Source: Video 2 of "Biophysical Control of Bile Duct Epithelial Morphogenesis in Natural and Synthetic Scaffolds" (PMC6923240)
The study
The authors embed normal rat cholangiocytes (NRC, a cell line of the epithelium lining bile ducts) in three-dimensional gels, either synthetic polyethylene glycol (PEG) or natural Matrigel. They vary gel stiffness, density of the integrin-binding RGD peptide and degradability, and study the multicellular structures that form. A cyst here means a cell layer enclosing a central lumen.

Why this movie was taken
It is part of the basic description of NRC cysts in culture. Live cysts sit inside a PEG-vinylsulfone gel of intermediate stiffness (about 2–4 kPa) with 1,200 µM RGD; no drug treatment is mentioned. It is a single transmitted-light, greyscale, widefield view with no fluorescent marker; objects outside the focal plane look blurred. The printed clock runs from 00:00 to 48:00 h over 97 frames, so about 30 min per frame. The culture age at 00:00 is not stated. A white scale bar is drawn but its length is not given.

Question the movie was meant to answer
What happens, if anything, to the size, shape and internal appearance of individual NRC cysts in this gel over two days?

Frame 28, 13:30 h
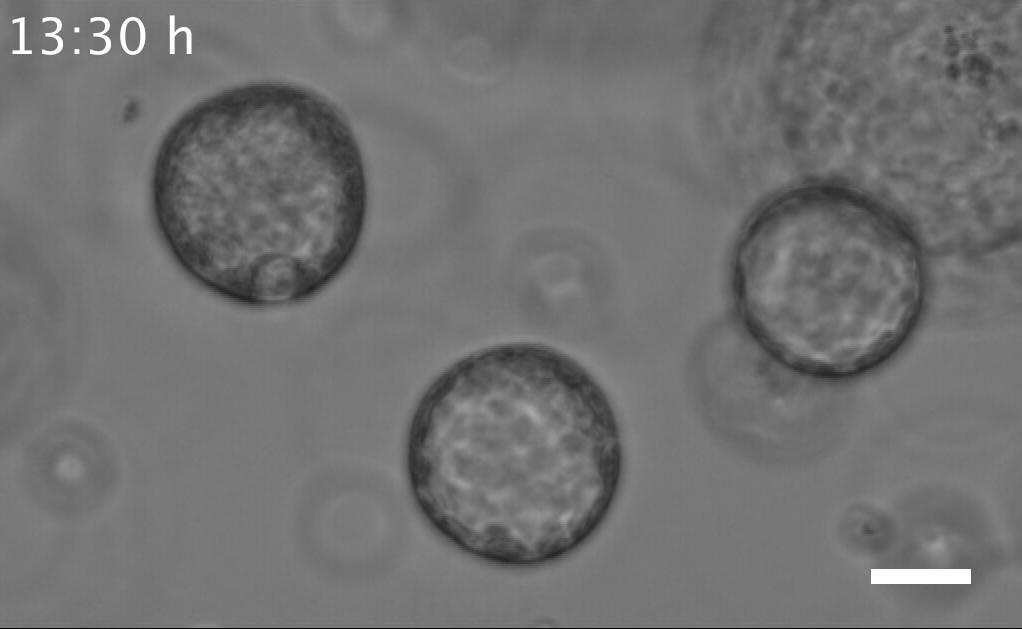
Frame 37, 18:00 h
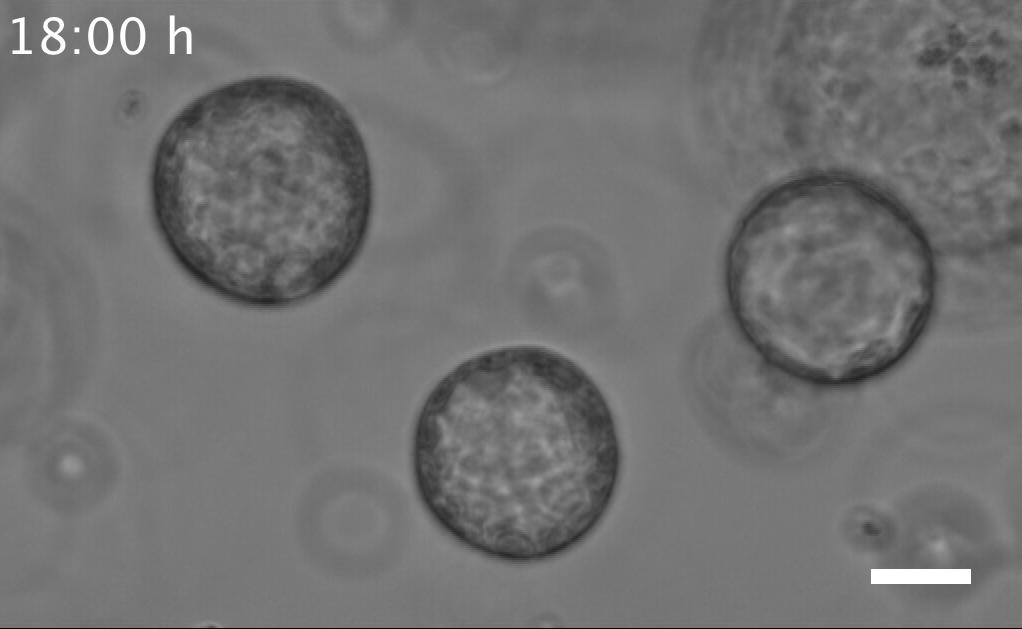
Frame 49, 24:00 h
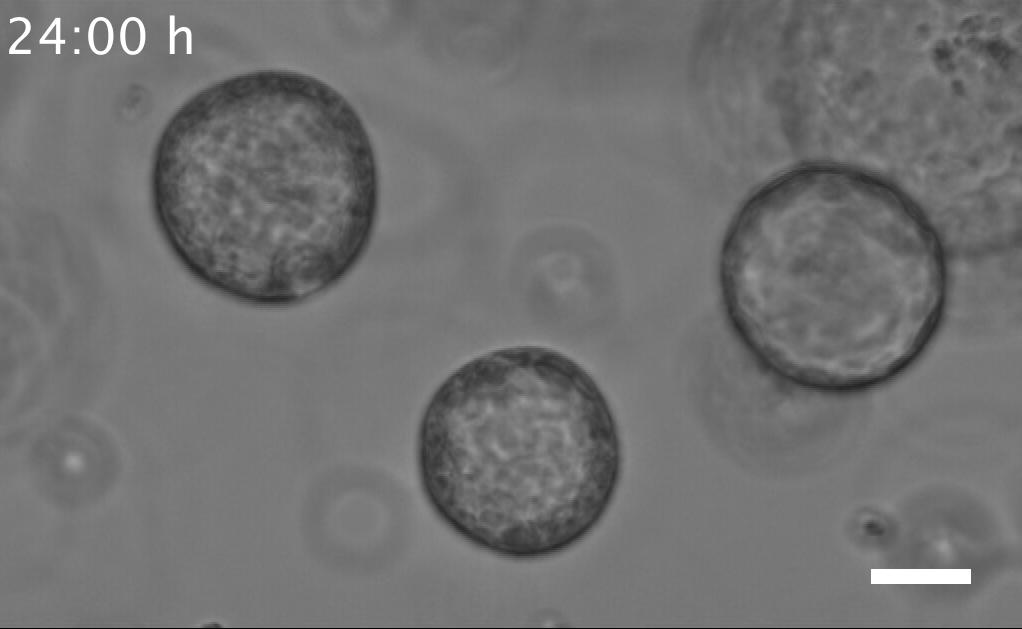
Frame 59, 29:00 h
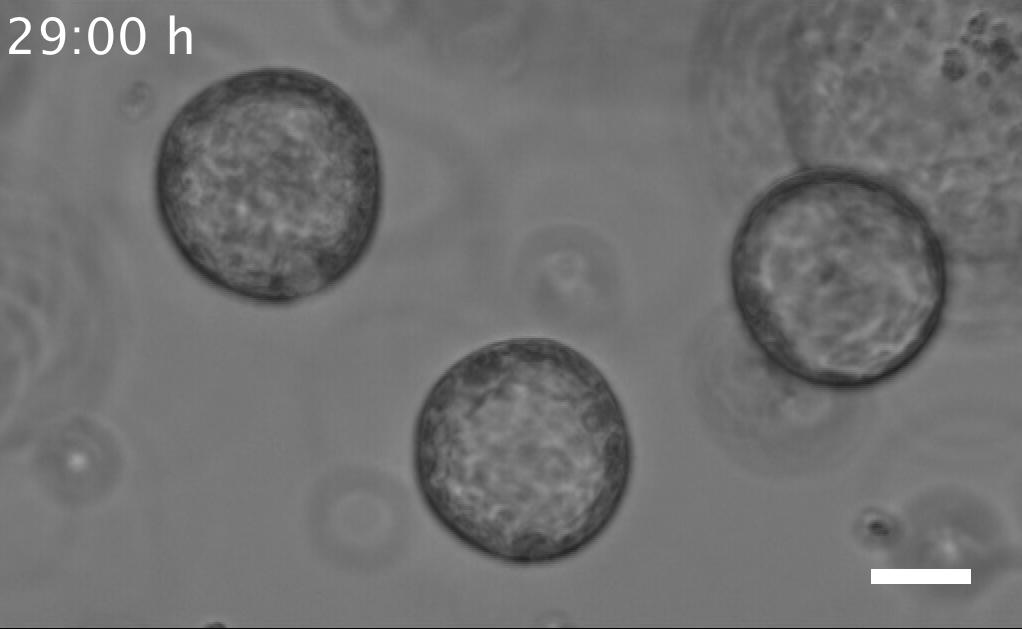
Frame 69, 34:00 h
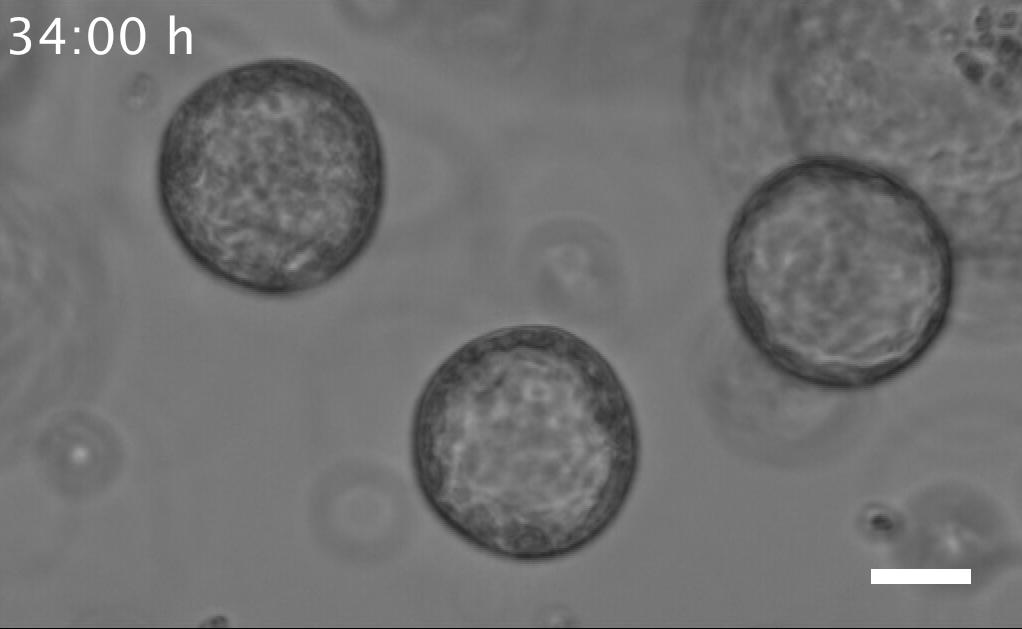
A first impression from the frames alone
A second mode of deflation: slow, decaying loss over about four and a half hours, then recovery. Seen: from 16:30 to 21:00 this cyst loses about 14% in diameter, fastest at first and then ever more slowly, while its rim broadens. It then refills and regains its peak by about 31:00. The other two focused cysts keep growing. This time course differs at least ninefold from the collapse beside the giant. Inference: a small persistent leak with pressure-dependent outflow, or a temporary switch from net secretion to net absorption. Two distinct ways of losing volume in one gel would be worth separating.

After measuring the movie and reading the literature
A bile-duct cyst shrank slowly, then refilled
In one movie, one of three in-focus hollow balls of bile-duct cells shrank over four and a half hours, by about a third of its estimated volume, then turned abruptly and regained its size, while a neighbour later lost about a quarter, mostly within one half-hour step.

The tests that would settle the cause, a tracer, a z-stack, inhibitors and faster sampling, cannot be run on this movie. What can be checked is the shrinkage, and it is real in 1 of 3 focused cysts, as a single event.

The separate cyst grows to 224.5 px by 16:30, falls smoothly to 193.4 px at 21:00 and re-passes its peak at 31:00. Diameter falls 13.8%, or 14.3% by a second edge method; if it stays spherical, volume falls 36%. Both neighbours grow meanwhile. The pattern of cells inside it contracts and re-expands with the outline, which does not happen in the neighbours, and the same test detects the neighbour's later collapse. The outline shrinks in every direction and stays sharp. This argues against defocus or drift. Two measurements fit less well: the pattern contracts more than the outline, and the rim stays broad after refilling. Average cell spacing also fell in growing cysts, so I do not use it.

The contrast with the cyst beside the giant holds: 26.5% lost there, 90% of it in one half-hour step, against at most 24% per step here. The ninefold figure is set by the sampling interval. Calling it a second mode goes beyond one event, since smaller intermediate dips exist.

A steady loss is a poor fit and a decaying one a good fit. Whether outflow depends on pressure is not shown: on all points both models fit equally, and without the unresolved first interval a simply fading outflow is preferred. The ending matters most. Inferred outflow drops from about 6-7% per hour to about zero within an hour, so a fixed passive leak is insufficient; the route must close. I favour a small leak that opens, drains for hours and reseals (about 0.55). A temporary absorptive state (about 0.28) is a serious rival, because no breach is visible. Active contraction is less likely but would suit the broad rim.

The source paper uses the movie only for growth; text and Figures 1-4 show no single-cyst trace, and supplementary figures could be read only as legends. The nearest opened paper reports organoid collapses lasting 30 min to 2 h, attributed to rupture. A relief valve in the zebrafish ear and toxin-opened junctions in pancreatic organoids show reversible and induced leaks. What is left as new is a 4.5 h, self-ending decline in one normal cholangiocyte cyst. It is a new case of known behaviour, of moderate interest.

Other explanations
1. Temporary switch from net secretion to net absorption (0.28). For: no breach seen, uniform shrinkage, smooth fade and reversal, and the preference for time-fading outflow without the first point. Against: fastest loss is at onset, and a strictly constant rate is rejected. Peak rate does not exclude it: if the ~100-px bar is 100 um (assumption), about 6 um/h of fluid per wall area, plausible for an epithelium (inference). Test needed: inhibitors and dextran; cannot be run.
2. One continuum of leak size and reseal time, not two modes. This is a version of the leak explanation and has no separate probability. Intermediate declines exist (right 11:00-12:30, 8.9%; separate 10:00-11:00, 3.8%), so the count speaks against calling n=1 a second mode.
3. A run of unresolved small drops (0.08). All nine steps are losses and the curve is smooth, but steps under 30 min cannot be seen.
4. Active wall contraction (0.06): would fit the pattern contracting more than the outline and the persistently broad rim, but volume loss still needs an outlet.
5. Flattening, focus or drift artefact (about 0.03). Against: edge gradient 9.1 to 10.4, interior pattern contracts with the outline, neighbours grow. No z-stack, so not fully closed.
6. Bath-wide osmotic or temperature change (<0.01): 2 of 2 other cysts grow throughout.

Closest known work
Nearest: PMC7903752 (opened). Pancreas and cholangiocarcinoma organoids inflate, 'suddenly' collapse and re-expand, sampled every 30 min, modelled as rupture under luminal pressure. Same: hollow epithelial ball, drops over 5% in volume, recovery, no synchrony. Different: an oscillation lasts 30 min to 2 h there; here the decline alone lasts 4.5 h, in a normal rat cholangiocyte cyst in PEG. Left as new: the duration and smooth self-ending decline, n=1.
PMC6008045 (opened): zebrafish endolymphatic sac relief valve; slow filling, rapid deflation, mean period 1.6 h, dye entry at each deflation. Same reversible leak logic; different organ and time scale.
PMC12807866 (opened): claudin-binding toxin makes pancreatic organoids leaky and the lumen shrinks; induced, not spontaneous.
PMC12238380 (opened): no relevant passage found.
PMC8419000, intestinal inflation-collapse (known from a reference list): not available.
PMC8664257, Hydra inflation-deflation: seen in search only.

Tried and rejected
Focus and drift artefact: edge gradient, sector displacement, other cysts, interior scale test, second segmentation; not supported. Background-patch registration failed as a drift reference: one patch locked onto the static scale bar, another was invaded by the growing cyst. Mean cell spacing dropped as evidence because it also fell in the growing cysts. Rim width dropped as a volume proxy because it did not return to baseline; rim-volume conservation is too ambiguous. Common cause: growth-rate correlations between cysts outside the events are weak (0.13, 0.26, 0.02). Visible leak site: none found. Constant absorption rejected. Leak against fading absorption: not separable. Ten literature searches gave no report of slow spontaneous deflation in cholangiocyte cysts.

